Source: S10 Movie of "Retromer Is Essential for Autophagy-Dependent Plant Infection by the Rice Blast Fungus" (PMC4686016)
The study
The authors delete genes for the retromer, a complex that sorts proteins at endosomes, and examine autophagy, spore and appressorium development, and plant infection. They also film tagged retromer and autophagy proteins in living cells.

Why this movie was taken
Still images cannot show how the two proteins are placed relative to each other over time. One living conidium (spore) is filmed by confocal microscopy (Nikon A1). The strain lacks its own MoATG8 gene and expresses RFP-MoAtg8 and MoVps35-GFP. Green is MoVps35-GFP, the core retromer subunit. Red is RFP-MoAtg8, used as an autophagosome marker; the paper describes the red signal in oblong vacuoles about 2-5 µm across and in round structures about 1 µm across. Three stacked panels show the same field: merge (top), green alone (middle, labelled FITC), red alone (bottom, labelled TRITC). White arrowheads mark two sites chosen by the authors. The printed clock runs from 0.102 to 12.857 s; about 16 distinct images. Scale bar 5 µm.

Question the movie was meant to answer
How are the green and red structures positioned relative to each other in a living conidium, and does this change over time?

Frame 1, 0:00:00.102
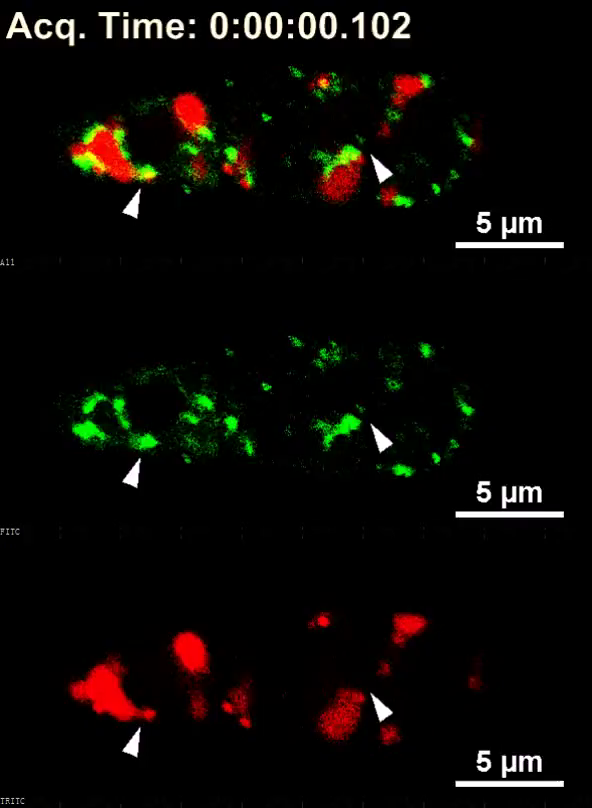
This conidium of the rice blast fungus, normally three cells in a row, carries the stores that fuel germination and appressorium formation, and it relies on autophagy to recycle them. Atg8, anchored to lipid, builds autophagosome membranes; when these fuse with a vacuole, the Atg8 trapped inside is released into the lumen, where RFP generally resists degradation. RFP-MoAtg8 therefore marks both autophagosomes and the vacuoles that receive them. MoVps35 is the retromer core, which retrieves cargo receptors before they are degraded; in this fungus it is known as fast-moving puncta on late endosomes and along the vacuolar membrane (PMC7814966). The movie asks whether retromer stays with Atg8 compartments or only brushes past them.

At this moment, Atg8 fills several bodies about 2-4 µm across, probably vacuoles, alongside smaller bodies of 1 µm or less that could be autophagosomes or small vacuoles. MoVps35 sits mostly at their margins: patches encircle the large body in the tapered end, and a cap covers one side of a mid-spore body, its outer end abutting a small Atg8 dot on that body's shoulder (the second arrowed site). At the first arrowed site, a MoVps35 patch overlaps a small Atg8 knob, about 0.5 µm across, and the Atg8-bearing neck that joins it to the tapered-end body. Other MoVps35 puncta, probably endosomes, lie apart from Atg8. One optical section cannot separate true membrane sharing from close apposition.

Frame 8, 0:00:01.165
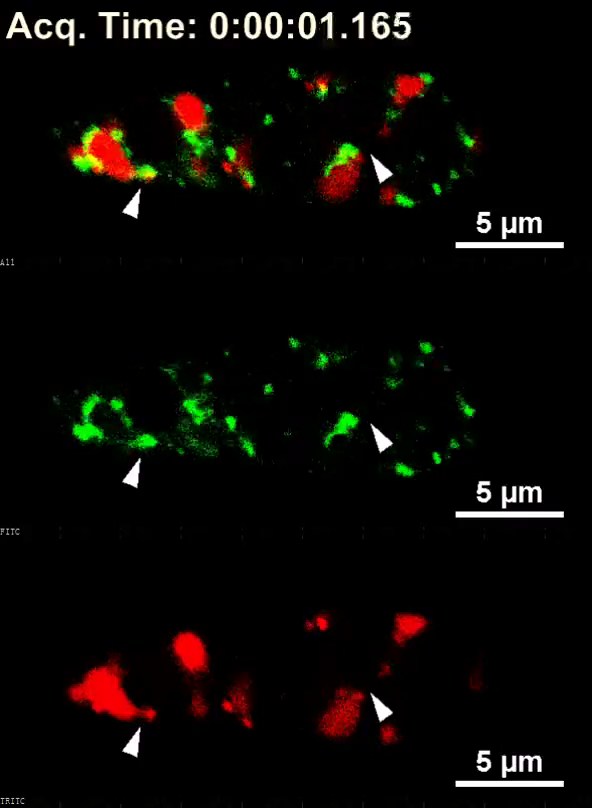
Over about one second, the Atg8 bodies barely move while part of the MoVps35 pool rearranges around them, as expected if large, slow vacuoles are served by smaller, mobile retromer-bearing endosomes or membrane domains. The clearest change is beside the bright Atg8 body next to the tapered end, where separate MoVps35 patches give way to one irregular cluster at its lower edge. Endosomes may be gathering or tethering there, but fusion cannot be claimed, since movement through the optical section would look similar.

The cap on the mid-spore Atg8 body draws into a tighter crescent without leaving its border. Near the small Atg8 dots on the upper side of the spore, a diffuse MoVps35 cluster becomes a compact spot. By contrast, the patches around the tapered-end body and the arrowed overlap on its knob persist, so these contacts outlast a brief collision. Persistence favours a tether or shared membrane, though crowding could also hold neighbours together for a second.

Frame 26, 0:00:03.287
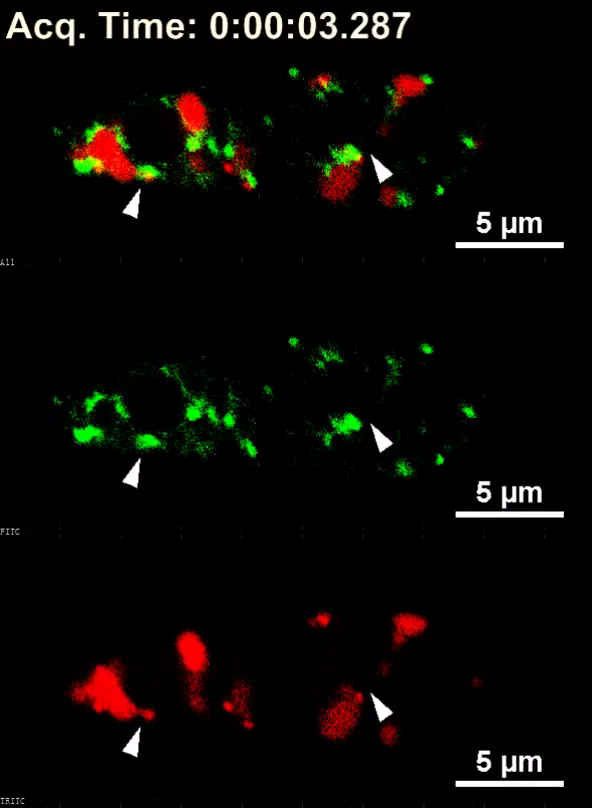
MoVps35 keeps redistributing around nearly stationary Atg8 bodies, so these contacts combine a stable position with turnover or movement of the retromer pool. Below the bright Atg8 body next to the tapered end, the irregular MoVps35 cluster resolves into a short row of puncta reaching toward the neighbouring small Atg8 bodies. This weakens my suggestion that endosomes were gathering there: the cluster was probably several endosomes or membrane domains lying close together. A MoVps35 strand running between the bright body and an unlabelled round compartment, faint since the start, now becomes continuous and about twice as bright. It keeps the same line, so it probably follows the compartment's rim, as a membrane domain, a tubule or a row of small endosomes.

On the mid-spore body, the crescent shortens into a compact clump at the second arrowed site, where its edge now overlaps a small Atg8 dot. The dot was already there, so MoVps35 probably shifted toward it along the margin, although slight refocusing could contribute. The compact spot on the upper side becomes diffuse again, so its compaction was transient. The first arrowed overlap has now lasted about three seconds, and Atg8 still bridges the knob and the tapered-end body beneath it, strengthening the case for a sustained association.

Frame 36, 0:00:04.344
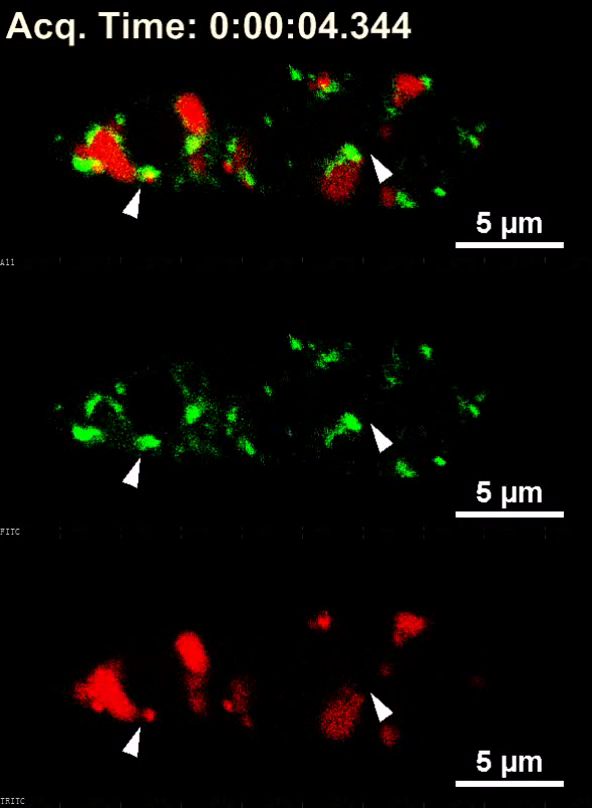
The Atg8 link between the first arrowed knob and the tapered-end body is lost, the clearest change so far. Through 3.3 s the neck carried about half the knob's Atg8 signal; it now carries about a quarter, while the knob stays equally bright and hardly moves. Fading of RFP would not dim the neck alone, so either the neck thins or divides, or it slips out of the optical section. MoVps35 covers the knob and the side where the neck ran. That is suggestive because in yeast Vps35 and its partners join Atg18 in a complex that cuts vacuole and endosome membranes (PMC9108610), but the movie cannot show that retromer acts here.

On the mid-spore body, MoVps35 spreads from its clump back into a crescent along the Atg8 margin. It still abuts the body, but the small Atg8 dot and its overlap are no longer distinct, so that overlap looks brief, or the dot left the optical section. Reversible reshaping at one border fits membrane domains or attached endosomes sliding along a vacuole.

Below the neighbouring bright Atg8 body, the puncta row loses its middle member while the punctum touching the body persists. A new MoVps35 punctum appears beside the tapered-end body, and the strand along the unlabelled compartment dims by about half, consistent with mobile endosomes and a changing supply of retromer to that rim.

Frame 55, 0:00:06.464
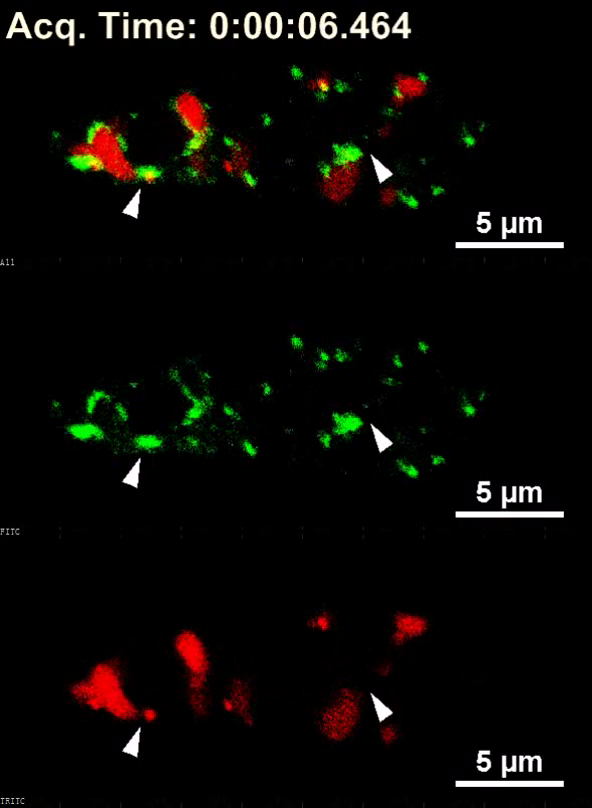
The Atg8 knob at the first arrowed site now stands apart from the tapered-end body: by 5.4 s the neck's signal fell to about a tenth of the knob's, and it stays low. The knob itself has barely moved, so the gap opens by loss of the neck and not by the knob travelling away, which fits a divided or very thin neck, though a neck outside the section would look the same. The knob may therefore be a small vacuole or an autophagosome. MoVps35 has overlapped it for over six seconds and spans the gap toward the larger body, so retromer-bearing membrane may link the two after the visible Atg8 link has gone.

Elsewhere MoVps35 continues to reshape along the borders of Atg8 bodies that hardly move. Beside the bright Atg8 body next to the tapered end, the MoVps35 punctum first fragments, then joins a branched strand that reappears along the same line beside the unlabelled round compartment. A return to the same line suggests a lasting rim where retromer gathers, either as a tubule, as retromer forms on endosomes in yeast, or as aligned small endosomes. On the mid-spore body, the crescent breaks into a thick clump and a small separate punctum, both still at the border, which fits a domain dividing or attached endosomes parting.

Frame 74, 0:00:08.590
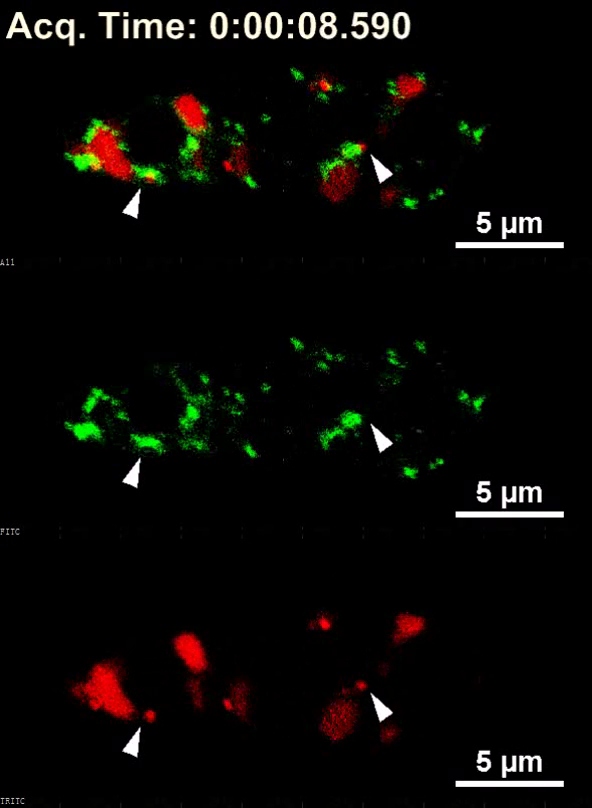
A small Atg8 compartment returns to the second arrowed site, touching the outer end of the MoVps35 clump. It is absent a second earlier and appears within about one second, far faster than autophagosomes generally form (minutes), so it probably moved back into the optical section. It sits about 0.5 µm from where the dot was last distinct, farther from the mid-spore body, so it may be the same one. This favours my alternative that the dot left the section, and weakens the idea that its contact with retromer was brief.

Along the mid-spore body, the MoVps35 clump and separate punctum now form a nearly continuous band, so the earlier split was reversible and not a lasting division. Beside the neighbouring bright Atg8 body, the branched strand brightens, breaks into puncta, then leaves a clump with a faint trail. Because some MoVps35 has lain along this line since the movie began, a rim on which retromer membrane comes and goes fits better than one short-lived tubule. At the first arrowed site, MoVps35 still overlaps the Atg8 knob after 8.5 seconds, although a small neighbouring punctum came and went. At the blunt end, a second MoVps35 punctum appears beside a long-standing one, away from any clear Atg8 body.

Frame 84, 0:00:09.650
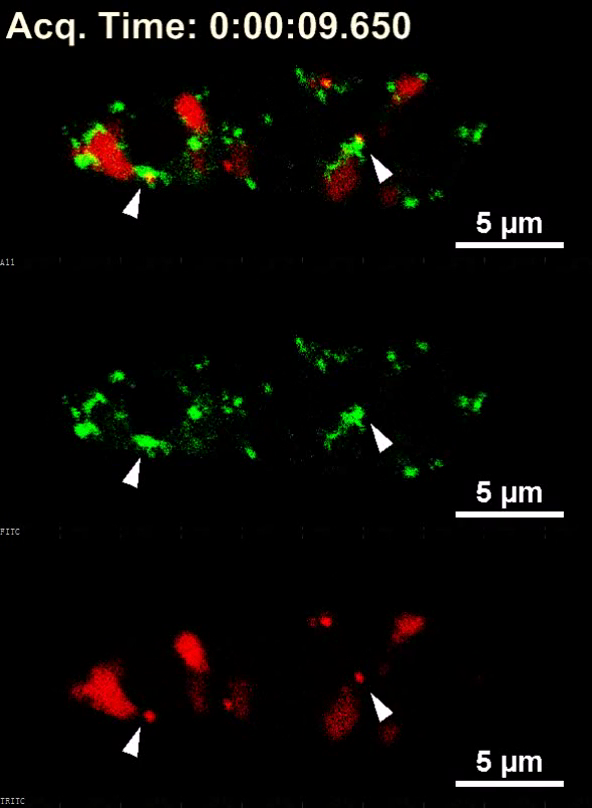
At the second arrowed site, the returning Atg8 compartment moves about 0.4 µm farther from the mid-spore body, and the MoVps35 clump shifts and extends the same way, so the two now overlap rather than just touch. Movement in step favours a tether or shared membrane over chance crowding, though it is a single step and the Atg8 body beneath also changes outline, so a slight shift of the spore's contents could carry all three. A thinner MoVps35 band still joins the clump to that body's margin, so retromer membrane may bridge the small and large compartments, much as at the first arrowed site, where overlap has now lasted over 9.5 seconds.

Elsewhere, MoVps35 stays restless. Below the bright Atg8 body, the clump rounds into one punctum as its trail becomes diffuse. A new punctum appears apart from Atg8 near the tapered end, probably a mobile endosome entering the section. Near the upper Atg8 dots, separate spots lengthen into a broken strand, perhaps a tubule or aligned carriers.

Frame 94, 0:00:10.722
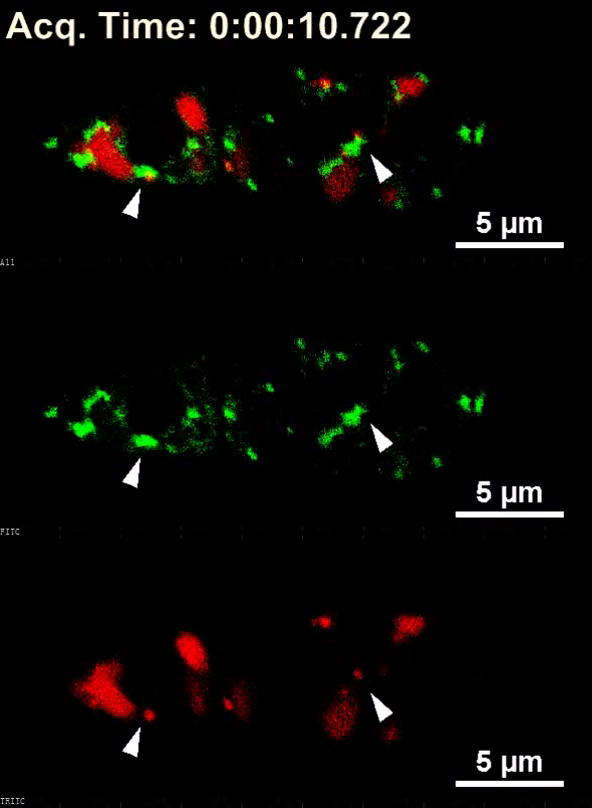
The retromer membrane bridging the second arrowed site and the mid-spore body divides: the MoVps35 band parts into an outer clump beside the small Atg8 compartment and a second patch on the body's margin, with a faint Atg8 bump between them. The small compartment stays near its new position while its overlap shrinks back to edge contact. Bridging there is therefore intermittent, and the contact with the small compartment outlasts it, which fits a tether better than one continuous shared membrane, although a thin link could lie outside the section.

At the first arrowed site, MoVps35 sheds or loses its trailing extension and tightens into a compact patch, yet still overlaps the knob after 10.6 seconds. The stable core with a changeable edge resembles an endosome giving off carriers.

Other retromer pools shift. The patch beside the small Atg8 body near the blunt end loses over half its signal in one second although that body remains, so this contact looser than the arrowed ones was probably lost or left the section, while the pair of puncta at the blunt end brightens. The punctum that had just appeared near the tapered end is gone. Another, just as bright as one that lay on the tip side of the large body, now sits about 1 µm nearer the tip where that one has vanished, so a single endosome probably moved there, well within the reach of motor-driven endosomes in fungi. The strand near the upper Atg8 dots returns to separate spots, so it was short-lived.

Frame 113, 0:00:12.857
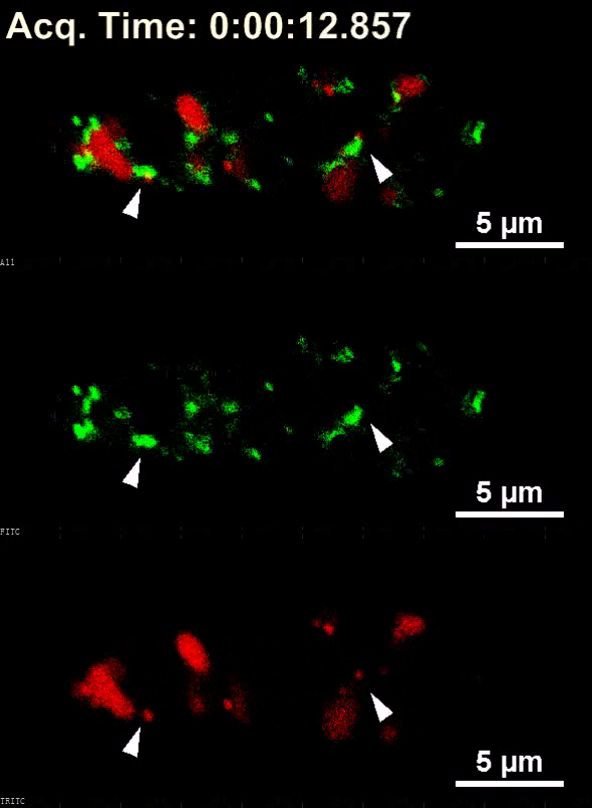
Retromer contact with the small Atg8 compartments at both arrowed sites lasts to the end. At the first, MoVps35 has overlapped the knob for nearly 13 seconds, which favours a tether or shared membrane. At the second, a thinner MoVps35 strand again links the clump to the mid-spore body's margin, so the recent parting was reversible, while the small compartment keeps its edge contact.

Other contacts are looser. MoVps35 loses its overlap with an upper Atg8 dot and gathers beside it. Around the tapered-end body, the arched MoVps35 patch straightens into a streak along the margin. The tip punctum stays bright for another second, then vanishes as an equally bright one appears about 1.5 µm away beside that streak; one endosome may have moved back to the vacuole, although two could have crossed the section. At the spore's blunt end, one of the paired puncta fades to a faint patch while its partner stays in place and bright, so the pair does not merge visibly. The strand along the unlabelled compartment has gone.

Retromer thus mostly borders Atg8 compartments, with a few durable overlaps. Atg8 bodies look fainter throughout than at the start, probably by bleaching, so their dimming is not evidence of degradation. Thirteen seconds cannot show whether these contacts help autophagosomes form.

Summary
Atg8 builds autophagosomes and is carried with them into vacuoles, whereas retromer retrieves cargo from endosomal and vacuolar membranes. Over 13 seconds, this conidium kept its large Atg8 bodies, probably vacuoles, nearly in place while MoVps35 reshaped around them. At 0.1 s, MoVps35 lay in patches around the tapered-end body and along one side of the mid-spore body. Between 1 and 9.65 s, MoVps35 beside the neighbouring bright body changed from a cluster to a row of puncta and finally one punctum, while a strand beside an unlabelled round compartment brightened and dimmed along one line and was gone by the end.

At the first arrowed site, MoVps35 overlapped a small Atg8 knob throughout. An Atg8 neck joined the knob to the large body through 3.3 s, then dimmed sharply by 4.3 s and left a clear gap by 5.4 s, while the knob stayed bright and in place. At the second, a small Atg8 dot lay on the large body's shoulder from the start, overlapped MoVps35 at 3.3 s, was absent from 5.4 to 7.5 s, and reappeared by 8.6 s about 0.5 µm farther out. Its retromer contact then lasted to the end, while the MoVps35 band linking it to the large body parted at 10.7 s and re-formed by 12.9 s.

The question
MoVps35 mostly borders Atg8 compartments, with small overlaps, and many puncta lie apart from Atg8. The arrangement does change: the first arrowed contact persists in every frame (0.1–12.9 s) even as the Atg8 neck beneath it disappears, whereas the second shifts from overlap at 3.3 s to no visible dot at 6.5 s, overlap at 9.65 s and mainly edge contact at 12.9 s. Elsewhere, MoVps35 overlaps an upper Atg8 dot at 0.1 s but lies beside it at 12.9 s, and a MoVps35 patch beside a small Atg8 body near the blunt end largely disappears after 9.65 s. The movie therefore answers the question partly. It shows positions and changes clearly, but one optical section of one conidium, about one image per second, cannot distinguish shared membrane from tethering, or loss of contact from movement out of the section. Steady fading of RFP also hides weak Atg8 structures late in the movie. It does not show retromer's role in autophagosome formation.

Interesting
1. Both arrowed Atg8 compartments begin adjoining a large body and later stand apart, with MoVps35 at the junction. At the first, the neck's loss within about two seconds is too selective to be bleaching. In yeast, the Vps26-Vps29-Vps35 part of retromer joins the autophagy protein Atg18 to cut vacuole membranes, and cells lacking it keep large vacuoles (PMC9108610). Retromer might therefore help small compartments divide from vacuoles here, or simply tether them. The separations are fairly clear in this section; the mechanism is a guess. Fast 3D imaging with a vacuolar membrane marker, with and without MoVPS35 or MoATG18, would test it.

2. MoVps35 stays on one side of the mid-spore body while changing shape. This suggests a specialised membrane domain or docked endosomes. I am confident of the asymmetry in this plane, not around the whole body, although the study's 3D reconstruction (S9 Movie) also shows MoVps35 as patches on Atg8 bodies and not complete shells. Rab5, Rab7 and vacuolar markers, 3D imaging and photobleaching recovery could separate these possibilities.

3. A round compartment, nearly 3 µm across, between the tapered-end and bright Atg8 bodies excludes both proteins, and MoVps35 lies along its rim from 0.1 to about 9 s. In the study's S3 Movie, MoVps35 lines large round compartments bounded by a stained membrane, described there as vacuoles, so this may be a vacuole that has received little Atg8; a nucleus or lipid body remains possible. Vacuolar, nuclear and lipid dyes would identify it. The study also filmed MoVps35 after MBC and LatA (S4 and S5 Movies); asking whether this rim persists then would show if microtubules or actin position it.

